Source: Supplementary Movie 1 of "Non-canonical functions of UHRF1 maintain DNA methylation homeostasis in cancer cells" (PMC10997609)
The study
The authors edit human colorectal cancer cell lines so that the endogenous proteins UHRF1 and/or DNMT1, both involved in maintaining DNA methylation, carry a fluorescent protein and an auxin-inducible degron. Adding auxin then destroys the tagged protein, and they measure what its loss does to growth and DNA methylation.

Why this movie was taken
It is part of the basic characterisation of the tagged lines. The cells are HCT116 UHRF1-AID/DNMT1-AID, in which UHRF1 carries mClover (green fluorescent) and DNMT1 carries mRuby2 (red fluorescent). Only the mClover (UHRF1) signal is displayed, as a single greyscale panel; brighter means more tagged UHRF1. The text describes the movie among tests of the lines before protein degradation is triggered; no auxin treatment is mentioned for it. Spinning-disk confocal, 60x oil objective, Z stacks of about 45 µm in 3 µm steps, deconvolved; whether frames are projections or single planes is not stated. One frame every 10 min for 20 h. No clock or scale bar in the frames.

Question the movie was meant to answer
Where is tagged UHRF1 in living, unfixed cells, and does its distribution change over time?

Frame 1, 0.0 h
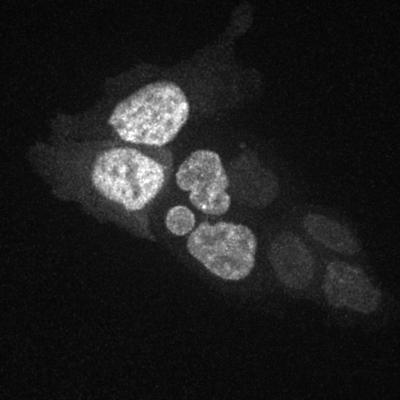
UHRF1 is the reader that helps daughter cells inherit DNA methylation. Other work shows that it recognises hemimethylated DNA behind replication forks and histone H3 carrying K9 methylation, then ubiquitinates PAF15 (mainly in early S phase) and H3 (mainly in late S phase) to recruit DNMT1, which methylates the new strand (PMC7060239). Here these HCT116 cells make UHRF1 fused to mClover and a degron. With no auxin mentioned, the movie should show where the fusion normally resides and whether it moves as cells cycle and divide.

At the start, UHRF1 is overwhelmingly nuclear, with only a faint cytoplasmic haze around the brightest cells. Its grainy texture fits binding to chromatin of uneven density, and the weaker patches inside nuclei are probably nucleoli. All the main nuclei look like interphase, with smooth borders and no condensed chromosomes.

UHRF1 level differs about five-fold between neighbours: two nuclei are rich in it, two intermediate and several dim. Cell-cycle stage may contribute, although in several cancer lines UHRF1 was reported to stay constant through the cycle (PMC2394215); clonal variation or focal depth could too. In the companion DNMT1 recording of these same cells, DNMT1 is punctate in both UHRF1-rich nuclei, as expected of replicating cells.

One nucleus is lobed, and a small round UHRF1-positive body lies between it and the nucleus below. This is probably a large micronucleus left by an earlier faulty mitosis. It shares the strong, smooth DNMT1 signal of the nucleus below, which is its likelier owner.

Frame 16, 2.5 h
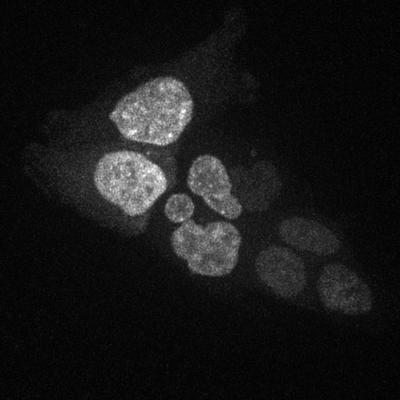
UHRF1 stays bound within the nuclei, but in the uppermost UHRF1-rich nucleus it is regrouping. From about 1.3 h its fine, even grain gives way to discrete foci, and by 2.5 h the brightest lie near the nuclear edge. Other work finds UHRF1 gathering at replication sites, and late-replicating heterochromatin often lies at the nuclear periphery, so this cell is probably moving into mid-to-late S phase. In the companion DNMT1 recording, DNMT1 is already punctate here and its pattern correlates with that of UHRF1, which favours newly replicated DNA over heterochromatin binding unrelated to replication. The equally UHRF1-rich neighbour also has punctate DNMT1 yet forms no strong UHRF1 foci, so UHRF1 foci mark only part of S phase, and nothing is imposed on all the cells at once. The lobed nucleus carries one or two isolated foci from the start.

The dim oval nucleus nearest the cluster changes from smooth to punctate DNMT1 at about 1.7 h, probably entering S phase, while its UHRF1 remains even.

The lobed nucleus narrows at its waist, and the nucleus below it becomes deeply notched. Both remain in interphase, so cytoskeletal forces or crowding probably bend them. The round body keeps its size and UHRF1 level, consistent with an intact envelope if it is a micronucleus. No cell divides, and UHRF1 shows no general export to the cytoplasm.

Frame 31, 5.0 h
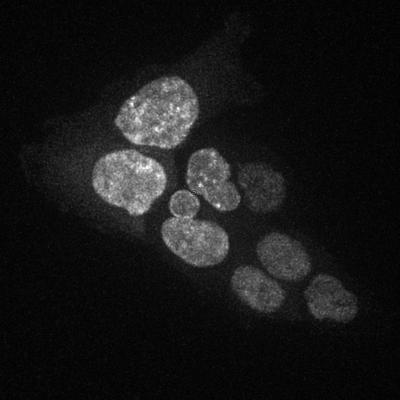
UHRF1 keeps shifting between chromatin sites in the uppermost nucleus: the patches near its edge give way, by about 4.2 h, to small sharp foci scattered through the interior. DNMT1, in the companion recording, forms foci at the same sites, so the cell is probably progressing through mid-to-late S phase, with UHRF1 following successive replication domains. Foci can also move through focus, so individual sites cannot be tracked.

The lobed nucleus strengthens its pattern. Its one or two isolated foci become several bright ones from about 2.8 h, and by 5.0 h both lobes contain them, as expected if the lobes share one cell-cycle state. The other UHRF1-rich nucleus develops a brighter patch near its edge late in the interval, perhaps starting the same change. Such staggered timing favours each cell's own cycle over a shared trigger.

The two dim oval nuclei accumulate UHRF1, by about 1.7-fold in 2.5 h. DNMT1 in the same nuclei rises less, so a focal shift alone is unlikely, although DNMT1's reporter bleaches faster. DNMT1 turns punctate in the second oval nucleus at about 3.5 h, after the first had done so, so UHRF1 is probably building up as these cells enter S phase. Their UHRF1 still forms no foci.

The notched nucleus rounds into a smooth oval, so its indentation was reversible bending. The round body stays against it, and both keep smooth DNMT1, which supports its being the owner. No cell divides.

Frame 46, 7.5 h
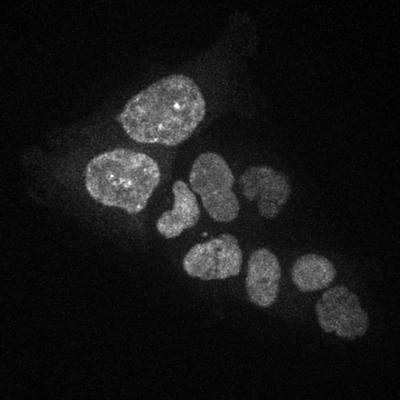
The cell with the notched nucleus divides, and UHRF1 leaves and regains chromatin as it does so. Still enclosed at 5.8 h, UHRF1 fills the rounded cell by 6.0 h, after envelope breakdown, leaving a modest fraction on chromosomes that gather into a metaphase plate by 6.3 h. Ten minutes later, at 6.5 h, both separating chromosome sets are strongly loaded with UHRF1, their signal up about 1.8-fold while the haze falls, inside a cell that is still single and round. Rebinding therefore begins in anaphase, before daughter nuclei could refill by import, and DNMT1 in the companion recording is still diffuse then. Loss and return of binding at these stages would fit mitotic phosphorylation and its reversal, but that is a guess. By 7.5 h UHRF1 is confined to two irregular, decondensing daughter nuclei.

The round body grows a coarse, UHRF1-rich rim from about 5.5 h and vanishes with this envelope breakdown, supporting its assignment to this cell. A little material lies off the plate, but its fate is unclear. A small UHRF1-positive dot near the daughters from 7.3 h could be a chromatin fragment.

This nucleus had no strong UHRF1 foci and smooth DNMT1 beforehand, as expected in G2. Elsewhere, the uppermost nucleus gathers UHRF1 into a few large foci, shared with DNMT1, that then dwindle; the lobed nucleus loses its foci, and the other UHRF1-rich nucleus gains central ones. This staggered sequence fits late S phase, with the lobed cell probably entering G2. The two oval nuclei keep accumulating UHRF1, now about 2.5 times their starting level.

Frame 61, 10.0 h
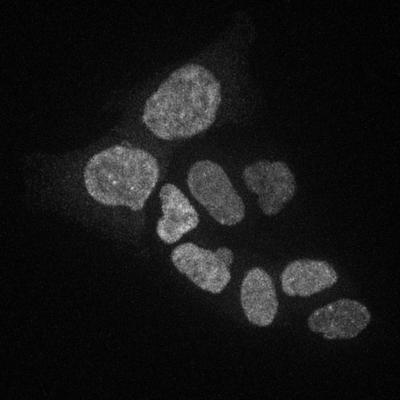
UHRF1 is leaving its foci in both UHRF1-rich nuclei, one after the other. In the uppermost cell most foci are gone by 8.3 h, apart from a brief bright pair at 9.7 h. Its neighbour keeps large central foci until about 9.2 h, then is left with a few weak ones. UHRF1 stays nuclear and returns to an even grain, so it is redistributing within chromatin, as expected if late replication is ending and these cells are nearing G2.

The daughters show no strong foci, as expected in G1, yet remain richer in UHRF1 than the lobed nucleus. Inherited protein therefore matters, and level alone cannot stage a cell. The lower daughter pinches out a small, dimmer lobe, probably a nuclear bleb or a micronucleus, perhaps from missegregated chromatin. The nearby dot disappears after 8.3 h.

The lobed nucleus relaxes into a smooth oval, so its waist was reversible. The dim nucleus farthest from the UHRF1-rich pair gains small foci from 9.7 h, possibly replication sites. No cell divides.

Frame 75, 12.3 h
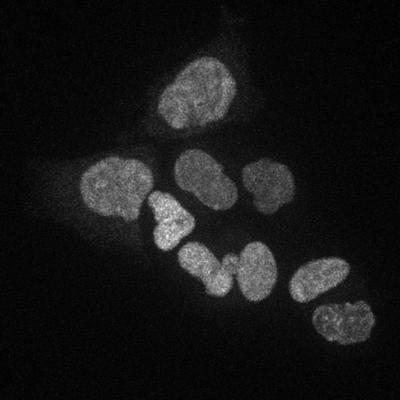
The dim cell farthest from the UHRF1-rich pair is taking its turn at regrouping UHRF1. Its sparse small foci grow brighter by 11.2 h and by 12.3 h become coarser patches inside and along a scalloped nuclear edge. DNMT1 forms foci with the same pattern in the companion recording, so the cell is probably moving through mid-to-late S phase. Its foci stand out although its overall signal stays low, so UHRF1's pattern says more about cycle stage than its amount does.

The UHRF1-rich pair now has evenly grained nuclei, the second losing its last clear foci around 11.2 h. DNMT1 has also gone smooth in both, and no longer shares a pattern with UHRF1, so both are probably in G2, but neither has divided. The uppermost becomes grooved, probably by bending.

The first division's daughters probably enter S phase. DNMT1 changes from smooth to clumped in the lower daughter between about 10.3 and 10.8 h and in the upper one at about 11.3 h, roughly 4 and 5 h after their anaphase. The lower daughter shows only a few brief UHRF1 foci around 10.8 h, so UHRF1 alone would barely reveal this step. The upper daughter now has the strongest UHRF1 signal, perhaps from new synthesis, while its DNMT1 changes little.

The lower daughter's small lobe rounds into a nearly separate body that retains UHRF1. Its DNMT1 turns clumped together with that daughter's nucleus, which supports a micronucleus or narrow-necked bleb of that cell with an intact envelope.

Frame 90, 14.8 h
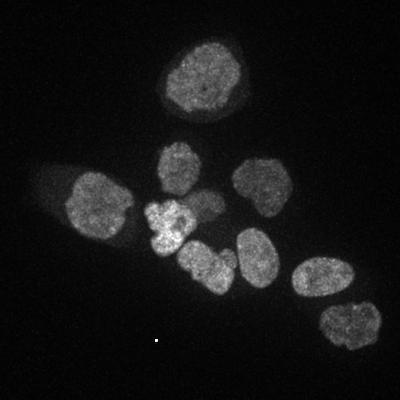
The formerly lobed cell divides, about six hours after losing its foci, which supports reading that loss as the end of S phase followed by G2. UHRF1 is still enclosed at 13.2 h. By 13.3 h it has spread through the rounded cell, and until 14.0 h it shows only slight central enrichment, so most has left chromatin. At 14.2 h UHRF1 abruptly re-concentrates on a granular, ring-like chromosome mass while the cell is still round, probably an anaphase seen along the spindle, and it fills two daughter nuclei by 14.5 h, repeating the first division's release and fast recovery. The lower daughter looks dimmer, perhaps because a tilted spindle left it at another depth.

The uppermost cell, still with an intact nucleus, rounds up by 14.8 h as its faint cytoplasm draws into a compact rim; it is probably approaching mitosis. The dim cell forms bright internal foci by 13.7 h, shared with DNMT1 in the companion recording, and both proteins largely lose them by 14.8 h, as expected if late replication is ending.

The first division's upper daughter becomes more lobed and patchy, with a UHRF1-poor hole, probably a nucleolus. Its DNMT1 stays clumped, so it is probably replicating although UHRF1 forms no strong foci in it.

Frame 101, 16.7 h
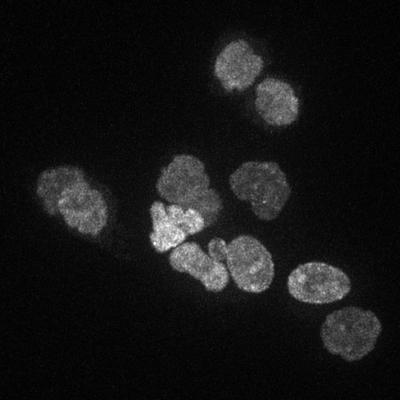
Both UHRF1-rich cells divide, their envelopes breaking down about 20 minutes apart, in the order in which they lost their foci, which supports reading them as G2 cells. In the uppermost cell UHRF1 spreads through the rounded cytoplasm by 15.0 h, with a granular fraction left on central chromosomes. At 15.8 h UHRF1 is strongly concentrated on two chromosome masses inside one still-undivided cell, and two daughters appear by 16.0 h. Its neighbour still holds an enclosed nucleus at 15.2 h and shows almost even UHRF1 from 15.3 h. At 16.0 h UHRF1 marks two chromosome masses inside one still-round cell, as in the uppermost cell and in the first division. In each case chromosome signal rises about 1.6- to 1.8-fold within one 10-minute step, so chromatin rebinding begins in anaphase, probably before envelope re-formation; import may then clear the cytoplasmic haze, largely gone by 16.7 h.

The formerly lobed cell's upper daughter enlarges and dims, consistent with UHRF1 diluting as chromatin decondenses. The two smooth oval nuclei gather UHRF1 into foci, one centrally and one largely near its edge, where DNMT1 also gathers in the companion recording, so they are probably moving into mid-to-late S phase. The lower daughter's small body looks separate, favouring a micronucleus.

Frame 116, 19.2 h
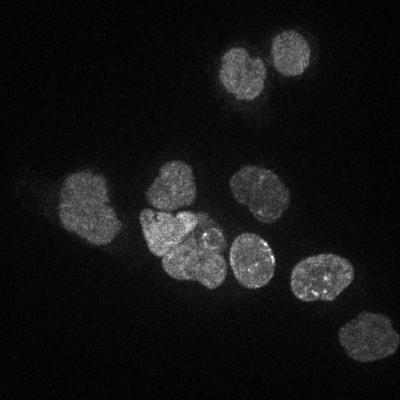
The two oval nuclei and the dim nucleus above them regroup UHRF1, each at its own time. In the oval nucleus nearest the cluster, UHRF1 moves from a central patch to beads along its edge from about 17.5 h, brightest at 18.5–19.2 h. The other oval nucleus exchanges edge enrichment for a few intense foci from 18.7 h. DNMT1 in the companion recording forms foci at the same sites in both, so they are probably progressing through mid-to-late S phase. The dim nucleus keeps a few weak foci, possibly starting the sequence, though its DNMT1 signal is too faint to tell.

The small round body regroups UHRF1 too, into a rim by about 17.7 h and bright foci by 19.2 h, while the lower daughter's main nucleus remains even. DNMT1 is also focal in the body, so its DNA is probably still replicating. Micronuclei are known to replicate late relative to their main nucleus (PMC8080619), which would fit a micronucleus of the lower daughter running out of step with it.

The recently born daughters keep even UHRF1, as expected in G1; the left pair overlap rather than demonstrably fuse. The upper daughter of the first division becomes less lobed. No cell divides.

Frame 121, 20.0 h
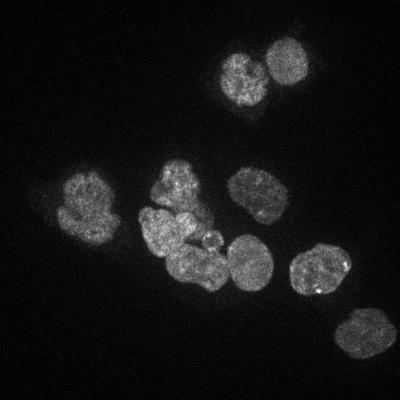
UHRF1 leaves its peripheral sites in the oval nucleus nearest the cluster: its edge beads dwindle through 19.7 h and are gone by 20.0 h, leaving an even grain. In the companion recording DNMT1 loses its foci and turns smooth over the same half hour, so this probably marks the end of S phase. In the other oval nucleus, interior foci fade while UHRF1 stays concentrated in a few intense edge sites, also holding DNMT1 and probably the last heterochromatin to replicate.

The small body keeps a UHRF1-rich rim and DNMT1 foci after its oval neighbour has lost both, so it does not follow that neighbour's cycle, as expected if it is the lower daughter's micronucleus replicating late.

Several recently born nuclei grow patchier, including one of the uppermost pair, while its sister stays even. In that patchy nucleus DNMT1 has become clumped and begins to share UHRF1's pattern, about 3.5–4 h after its anaphase, so it is probably entering early S phase. In the others UHRF1-poor gaps may still be nucleoli enlarging in G1, or the same step beginning.

No cell divides. Overall, UHRF1 stays nuclear through interphase, gathers into foci at different times in different cells, and spreads through the cytoplasm only briefly in mitosis.

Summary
UHRF1 binds hemimethylated DNA and modified histone H3 and, in other work, recruits DNMT1 to newly replicated DNA. Here tagged UHRF1 stays in interphase nuclei, but its arrangement changes cell by cell. In the uppermost nucleus, an even grain gives way to foci from about 1.3 h, first near the edge, then scattered, then few and large, mostly gone by 8.3 h. The lobed nucleus carries isolated foci from the start and several from 2.8 h; the second UHRF1-rich, dim and oval nuclei regroup UHRF1 later, each on its own schedule and not always in the same order. The companion recording of DNMT1 in the same cells shows DNMT1 at the same foci, and both proteins lose them together, so the pattern follows mid-to-late S phase. DNMT1 turns punctate before strong UHRF1 foci appear, so UHRF1 foci mark only part of S phase.

Four cells divide: the notched cell (envelope breakdown about 6.0 h), the lobed cell (13.3 h), then the UHRF1-rich pair (15.0 and 15.3 h). Each time UHRF1 spreads through the rounded cell, with a variable remainder on chromosomes, then returns abruptly 30–50 minutes later, in anaphase, and fills both daughters. Eight main nuclei become twelve. The three cells with earlier foci enter mitosis roughly 5–7 h after losing most of them.

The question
Tagged UHRF1 is nuclear and chromatin-associated in living interphase cells, with little in the cytoplasm (0.0, 5.0, 12.3 and 20.0 h). Its distribution does change: foci form and dissolve within nuclei (1.3–14.8 h and 16.0–20.0 h), and UHRF1 disperses during mitosis and is re-concentrated on chromosomes and in daughter nuclei (6.0–7.5, 13.3–14.5 and 15.0–16.7 h). The movie answers location and change clearly. UHRF1 alone only partly explains them; the companion DNMT1 recording supports S phase, though DNMT1 foci are not a direct measure of DNA synthesis. Amount is less certain, since focal depth, bleaching and nuclear volume affect brightness, but the two dim oval nuclei gain about 2.5-fold UHRF1 by 7.5 h while their DNMT1 barely rises and other nuclei fade, which points to accumulation.

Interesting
The small round body forms a UHRF1-rich rim and foci at 17.7–20.0 h while the adjacent lower daughter's nucleus shows none. DNMT1 became clumped in both together at about 10.5 h and is still focal in the body at 20.0 h, so it is probably that cell's micronucleus replicating late and at risk of faulty methylation inheritance. Confidence is moderate; a membrane marker, lamin B1, PCNA and an EdU pulse would test this.

UHRF1 loads both separating chromosome masses inside still-undivided cells at 6.5, 15.8 and 16.0 h, and probably at 14.2 h, within one 10-minute step, while DNMT1 is still diffuse at 6.5 h. Rebinding in anaphase is therefore a repeated feature, not an effect of import alone. Confidence is high for the timing and low for the cause; faster imaging with envelope markers, photobleaching recovery and phosphatase inhibition could separate binding from import.

UHRF1 accumulates in the two oval nuclei as DNMT1 turns punctate, whereas other cancer lines were reported to keep it constant (PMC2394215). Foci also appear in UHRF1-rich nuclei and in the dim nucleus (9.7–14.8 h), so they form across a wide range of levels. Calibrated whole-nucleus volumes with PCNA, followed by graded auxin depletion, could find the minimum level needed for foci and for methylation maintenance.

